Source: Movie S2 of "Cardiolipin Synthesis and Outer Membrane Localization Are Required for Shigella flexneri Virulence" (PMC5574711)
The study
Shigella flexneri is a bacterium that invades human gut epithelial cells, multiplies in their cytoplasm, moves by polymerising host actin and can enter neighbouring cells. The authors delete genes for making or transporting the membrane phospholipid cardiolipin and test what this does to infection.

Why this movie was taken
It follows a clsA deletion mutant (clsA encodes a predicted cardiolipin synthase) in a monolayer of human HT-29 intestinal cells; companion movies show wild type and other mutants. The bacteria express IPTG-inducible CFP. The host cells express plasma membrane-targeted YFP, but the supplied frames are greyscale and show no obvious host outlines; the bright rods are taken to be the CFP bacteria. Single panel, spinning-disc confocal; Z-stacks were captured every 2 min for 6 h, beginning 2 h after infection, and the movie was made in Imaris. No clock is printed. Scale bar 10 µm.

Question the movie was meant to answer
How do the number, shape, movement and position of clsA mutant bacteria change over time in the host cell monolayer?

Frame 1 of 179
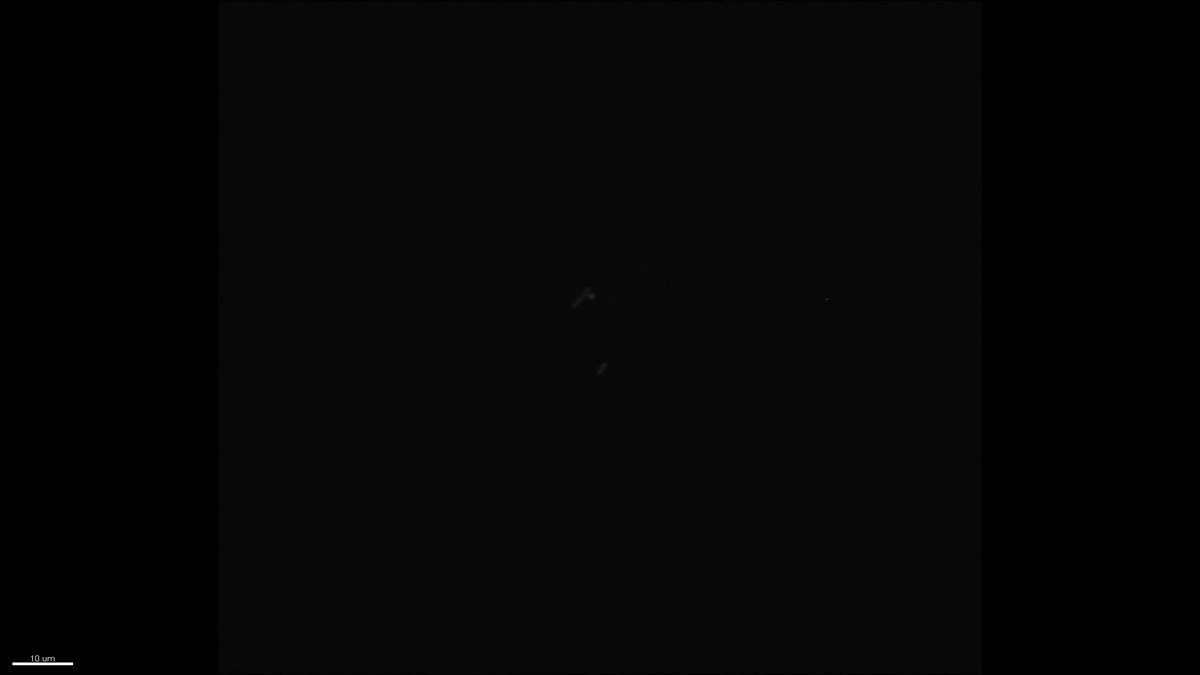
The system is a monolayer of human HT-29 intestinal cells newly colonised by *Shigella flexneri* lacking clsA, a predicted cardiolipin synthase gene. In wild-type infection, known from other work, the bacterium uses its type III secretion system to enter the cell, breaks out of the vacuole and divides in the nutrient-rich cytosol. The outer membrane protein IcsA gathers at one pole and recruits host N-WASP and Arp2/3, whose actin tail drives the rod forward and pushes it, inside a membrane protrusion, into the neighbouring cell. Cardiolipin favours curved membranes at poles and division sites, so its loss could affect septation, polar IcsA or envelope integrity. Other synthases may partly compensate. The movie tests which steps still work: growth, division, motility or spread.

About 2 h after infection, the mutant is still at a founding stage. CFP marks only a few bacteria: a rod roughly 4–5 µm long with a short body against one end, perhaps a sister cell or a second bacterium lying at an angle, and a lone rod of about 2 µm some 12 µm away. The weak CFP probably reflects early reporter induction, though depth or display scaling could contribute. Without host outlines or actin label, I cannot tell whether they share a cell or are moving.

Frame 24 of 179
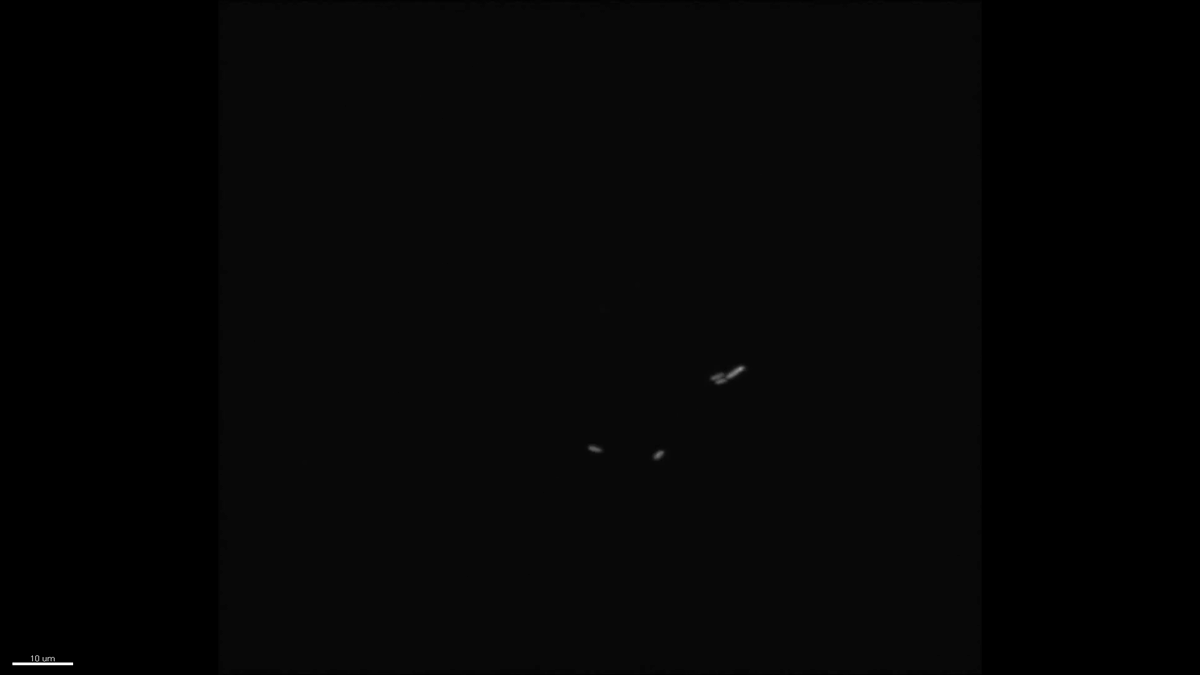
Within 46 minutes the clsA mutants both divide and travel, so neither step strictly needs this synthase. The lone rod jumps about 11 µm in one 2 min step and settles some 22 µm from its start within 8 min, while its neighbours stay put. Drift cannot explain that; roughly 5 µm/min fits actin propulsion, though no tail is labelled. The other two bodies part and the shorter one leaves. The longer grows to about 5 µm, then is replaced within 2 min by two rods of about 3 µm lying some 15 µm apart, probably its daughters. One of them joins the settled rod and founds the present cluster. There a rod of about 4 µm develops a midcell CFP gap, and its halves soon lie side by side, so septation is completed, with another synthase perhaps supplying cardiolipin.

CFP now marks five bodies, up from two or three, each brighter, probably because reporter protein is accumulating. The two paler rods fade from view in the last 6 min and bright ones appear elsewhere, so the two single rods now about 10 µm apart cannot be matched to them; some bacteria probably pass through unseen depths. Whether any rod crossed into a neighbouring cell remains unknown.

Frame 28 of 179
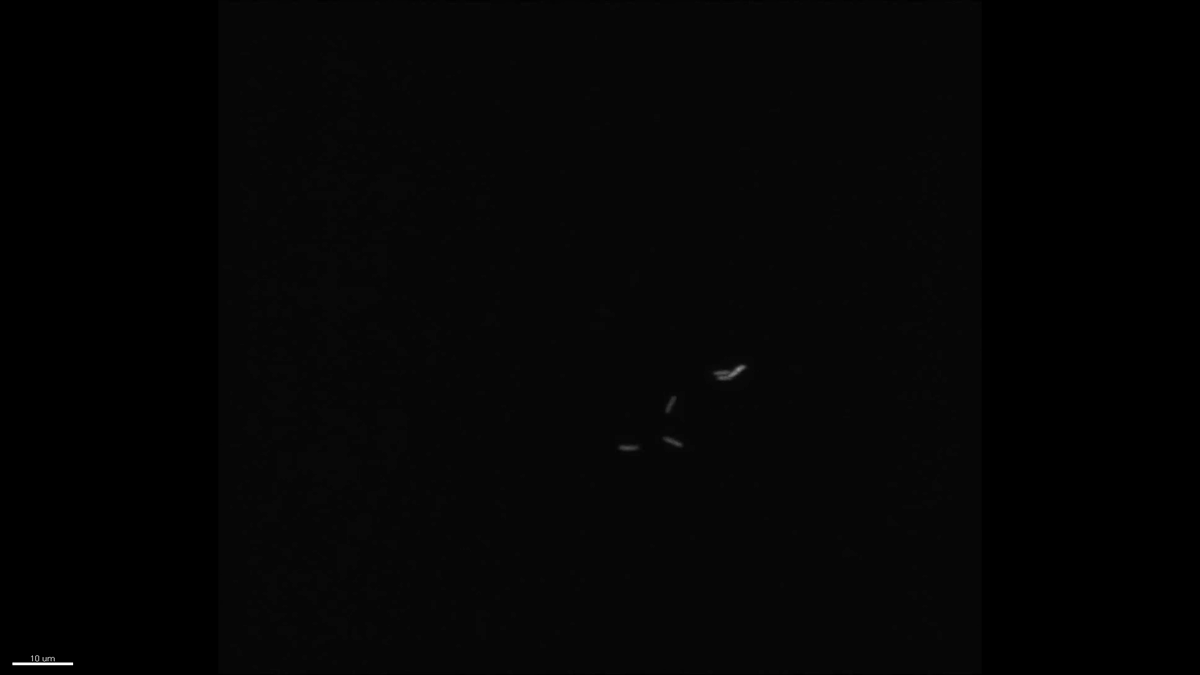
At least one clsA mutant is moving by itself, so the machinery for intracellular movement still works without this synthase. The single rod farthest from the cluster jumps about 7 µm in the first 2 min, appears to double back, then moves toward its neighbour. If it is the same rod throughout, it covers at least 15 µm for a net gain of about 6 µm. The cluster barely shifts, so drift cannot explain this; a curving, actin-driven path is likely, and 2 min sampling probably underestimates speed. The cluster's bacteria may lack productive tails or be held by their surroundings.

CFP also reveals another rod between the cluster and the single rods, faint at first and bright 2 min later. Neither single rod has halved in length, so it more likely arrived from another depth than was born here. With about six bodies now, the count reflects arrivals as well as births. Entry into a neighbouring cell remains untestable.

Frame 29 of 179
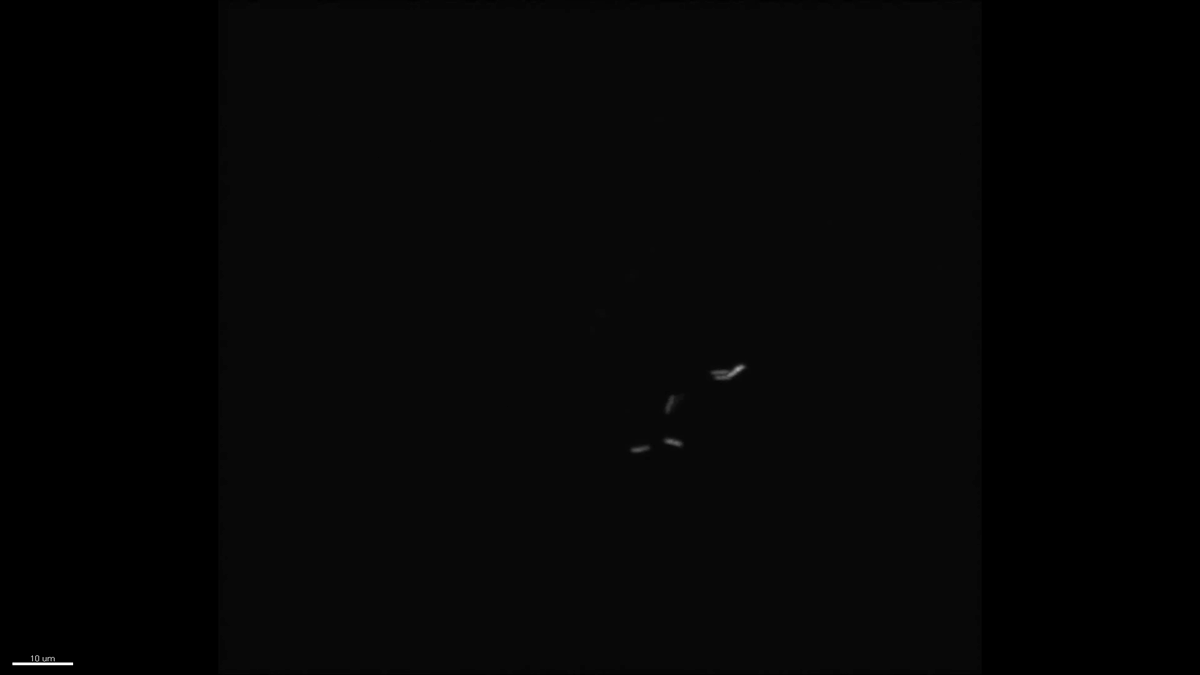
One mutant rod is still moving on its own, but much more slowly. The outer single rod advances about 2 µm toward its neighbour and tilts slightly, compared with its earlier 7 µm jump in the same 2 min. The neighbour and the cluster hold their places, so drift is not the cause. Weaker or intermittent actin assembly behind it, or an obstacle such as an organelle or the cell cortex, could explain the slowing. Movement in depth would also be hidden here.

The rod between the cluster and the singles stays put, but faint CFP now projects at an angle from its end nearer the cluster. This is probably a second bacterium coming in from another depth, though the rod turning while the stack was captured could look similar. Nothing indicates a completed division: the single rods keep their length, and the cluster still looks like one longer rod with two shorter ones side by side.

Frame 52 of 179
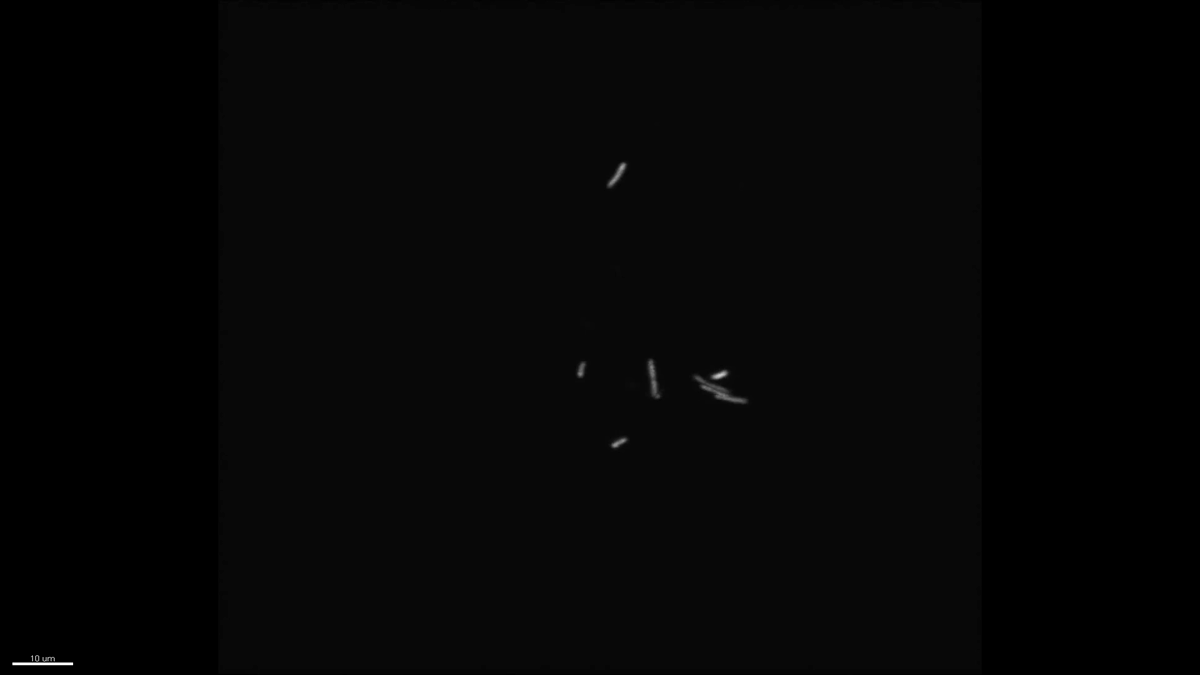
The clsA mutants keep multiplying and scattering over 46 minutes: CFP now marks about eight rods, up from six or seven. At the group's edge a rod of about 5 µm shows a midcell CFP gap, kinks into a crossed pair and separates. One half stays nearby, while a rod of the same length next lies some 16 µm away and 2 min later another 15 µm further. If this is its sister, a newborn bacterium moves at 7-8 µm/min, consistent with actin propulsion; only the 2 min gaps leave its identity uncertain. It then parks about 30 µm from the group for some 12 min, lengthening slightly, before shifting 6 µm in the last 2 min. That distance exceeds a typical HT-29 cell's width, suggesting but not proving a different host cell.

Motility differs between bacteria. The earlier fast rod has stayed almost parked and has not lengthened. The cluster holds three or four rods, fanning apart yet staying within a few micrometres of its old site, so drift is negligible. A rod of about 6 µm beside it is either elongated before division or two sisters still end to end, so delayed septation remains only a possibility.

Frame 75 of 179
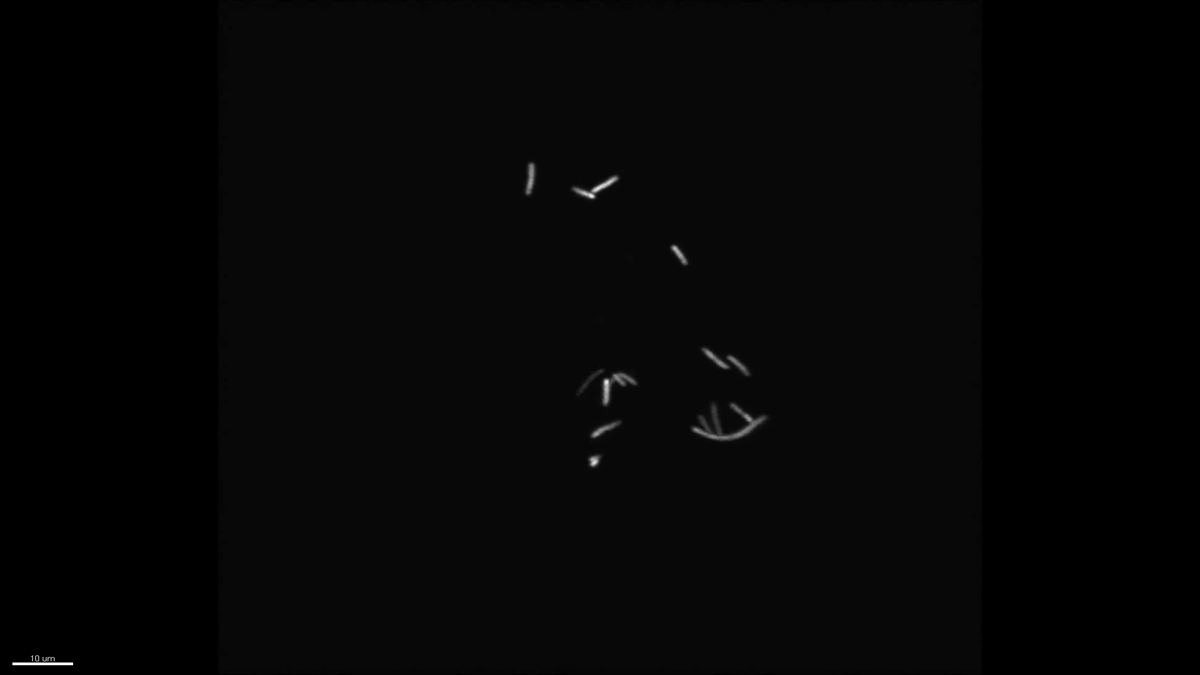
The clsA mutants grow and divide here: CFP marks about 16 bodies, up from roughly eight 46 minutes ago. The isolated rod that had been travelling now stays near its site, lengthens from about 4.5 to nearly 8 µm in some 34 minutes, kinks at midcell and becomes two rods hinged at an angle, so septation is followed to completion. Its growth and the count both suggest doubling in about 40-45 minutes, though arrivals from other depths could inflate the count.

Motility persists in bursts. A rod disappears from the lower left of the group as one appears about 20 µm away, and 2 min later it lies another 10 µm on, where it parks about 10 µm from the hinged pair. Another leaves the upper part of the cluster and covers about 16 µm in 6 min before turning back. Actin-driven spread is likely, but host boundaries are unseen.

Septation may not be uniform: one body reaches 12-13 µm, against 3-5 µm for most others. It appears beside the cluster within 2 min, then slides and re-bends as one continuous piece, which favours a motile, flexible filament delayed in division over separate rods that happen to line up.

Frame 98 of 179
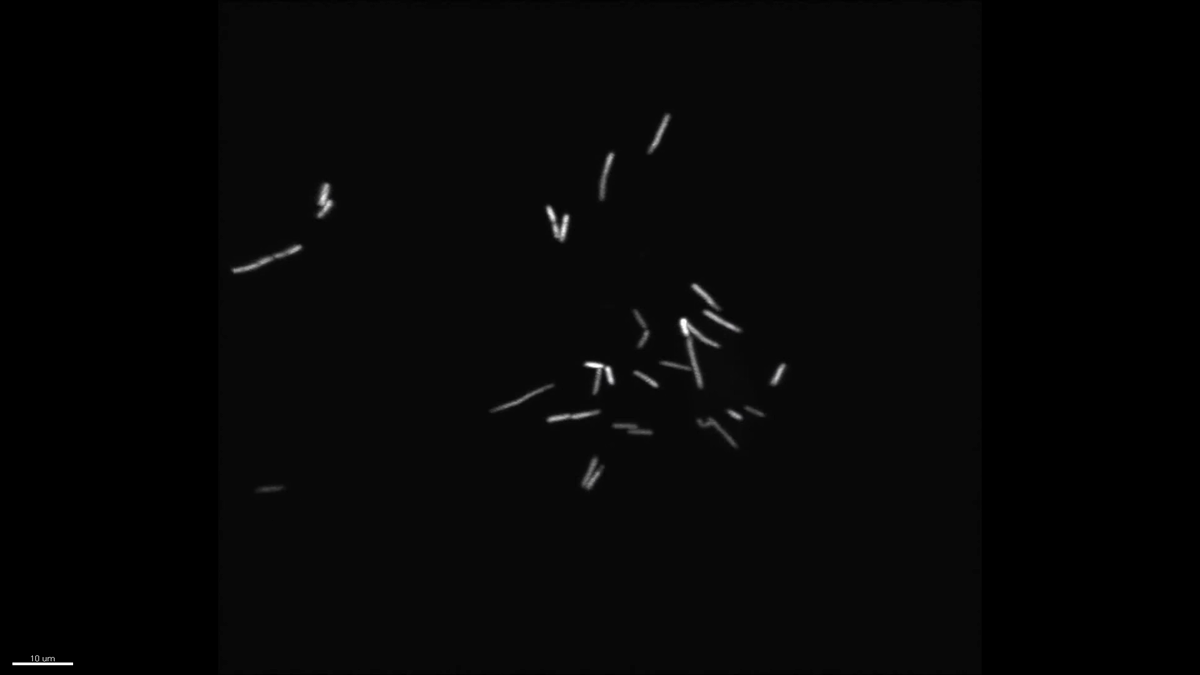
The clsA mutants double again in about 46 minutes, from about 16 to about 33 CFP-marked bodies. Division shows best in the upper group: the solitary rod becomes two hinged sisters within 16 minutes, which separate by 24 minutes.

The long curved body fares differently. It slides along its own arc and reaches about 18 µm without splitting, then within a single 2 min step loses more than half its CFP and shortens to about 13 µm; over the next 4 min it crumples into a zigzag. At that same step a faint CFP haze fills a bounded area of roughly 10 by 20 µm around it, and it stays there. The filament has probably lysed or become leaky, spilling CFP into the host cytosol, whose limits the haze may trace. Sinking in depth could dim it, but would not explain the haze. A filament that fails to divide may therefore also lose its envelope, although one event cannot show why.

Spread has widened. A bright rod appears almost 40 µm beyond the upper group, whose four rods are all still present, so its origin is unseen; two touching short rods later occupy its site. Another rod may have crossed a similar distance in 8 minutes, about 5 µm/min, consistent with actin-based motility. Entry into new host cells is likely but unproven.

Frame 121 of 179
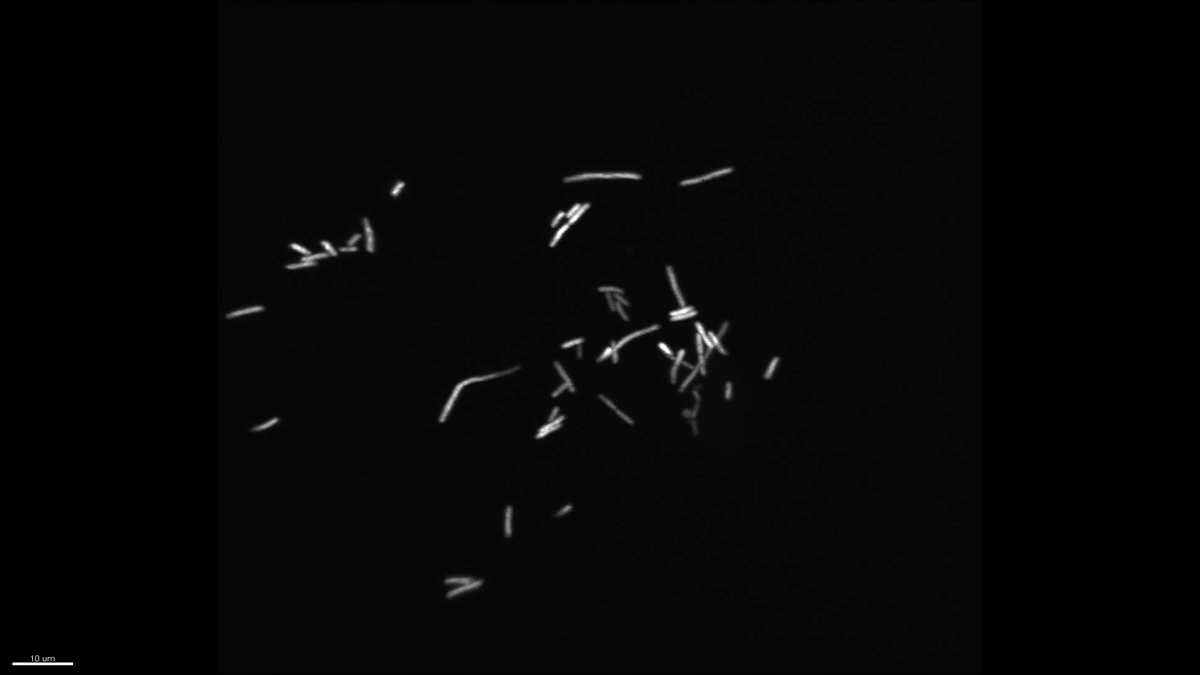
The clsA mutants keep growing, but division looks uneven: CFP marks roughly 50 bodies, up from about 33, less than another doubling, though overlap may hide some. The bright hinged pair in the upper group becomes four rods as each sister septates, while its two neighbours lengthen from about 7-8 to 9 and 12.5 µm without separating. Near the centre, another body grows from about 11 to 17 µm, bows, then kinks sharply, perhaps pressing against a host-cell edge. These look like delayed septation. It is not a complete block: the left outpost's long body breaks up, and that outpost grows from three bodies to about nine. Wild-type bacteria in the companion movie show almost no bodies beyond 9 µm at this stage, so the delay probably follows from clsA loss. The crumpled, dim filament stays where it collapsed within its CFP haze, consistent with a dead cell.

Spread continues. The lower pair, each about 5 µm long, breaks into about four bodies in one 2 min step, and within 4 min a hinged pair lies some 23 µm beyond the old site, up to 8 µm/min and consistent with actin-based movement. Most of the long bodies, by contrast, pivot or bend with little net travel.

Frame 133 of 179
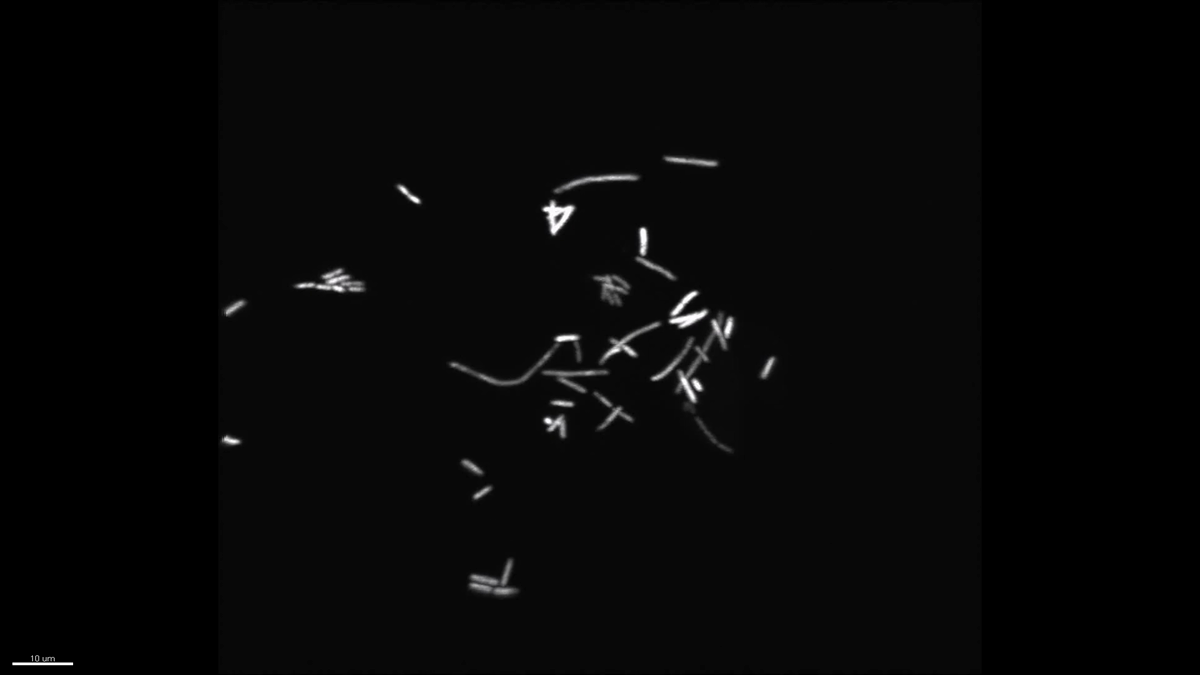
The *clsA* mutants still complete septation while one filament keeps elongating. The lower hinged pair becomes four rods, probably its daughters. Above it, a rod of about 6 µm develops a midcell gap, and within about 4 min its halves lie offset, showing sister separation. CFP-marked bodies rise only modestly, to roughly 55-60 in 24 min.

The filament near the centre grows from about 17 to 21 µm without splitting, so biomass increases faster than septa resolve there. Its bend shifts along the body, opens into an arc and sharpens again, while the whole body shuttles by as much as 10 µm in 2 min. That favours a flexible filament pushed against host structures, perhaps by actin, over a chain hinged at one septum, although tilting in depth could mimic some kinks.

Motility varies: two rods leave the right-hand cluster, moving about 6-7 µm within 4 min, while the left outpost packs into a near-parallel raft. Host-cell crossing remains unproven.

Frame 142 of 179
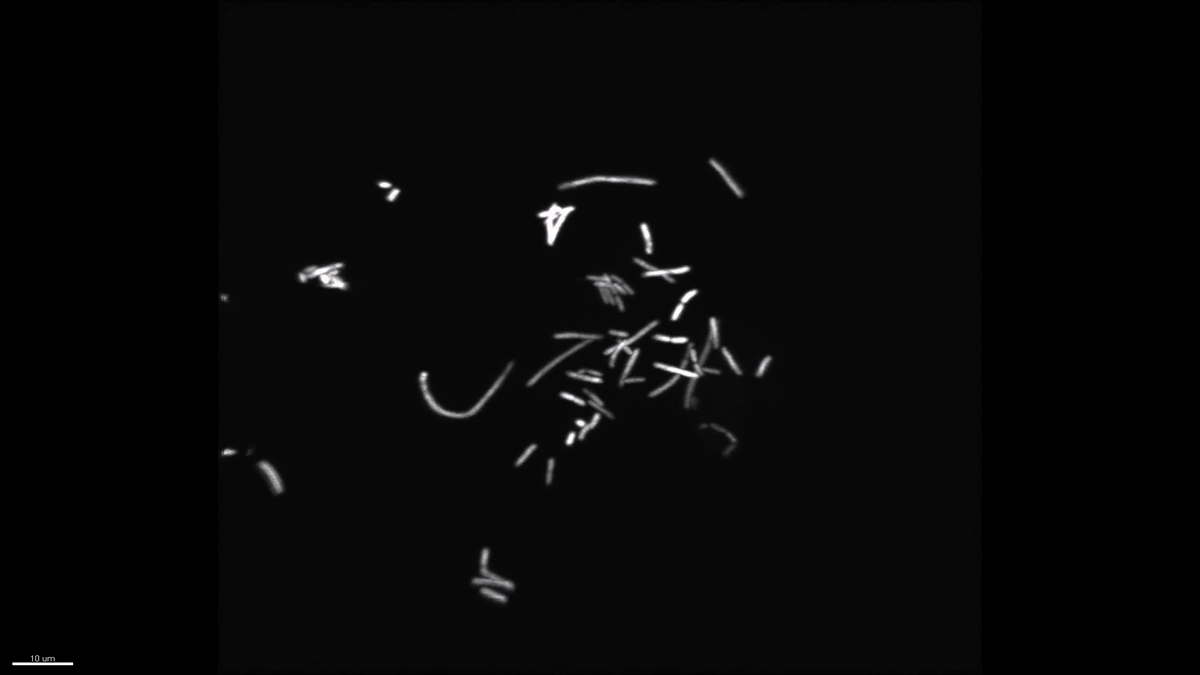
Division and elongation still run side by side among the *clsA* mutants. The solitary upper-left rod, about 4-5 µm long and slightly waisted, folds at midcell within 4 min. By about 8 min it is two bodies of about 2 µm that stay close together, so septation and sister separation finish normally there. The filament, however, grows only from about 21 to 22-23 µm without splitting, and the long upper body lengthens from about 14 to 16 µm.

The filament snaps into an L, relaxes to an arc, then forms a U while withdrawing from the central group. These reversible shapes strengthen the case for an elastic body under force, probably from actin propulsion against host structures, but actin is unlabelled.

Dispersal continues: bright right-hand rods separate and short rods stream from the lower central cluster, while the upper body barely moves. A pair-like thick body appears near the left edge within 4 min, by motility or from another depth. Overlap prevents a reliable new count.

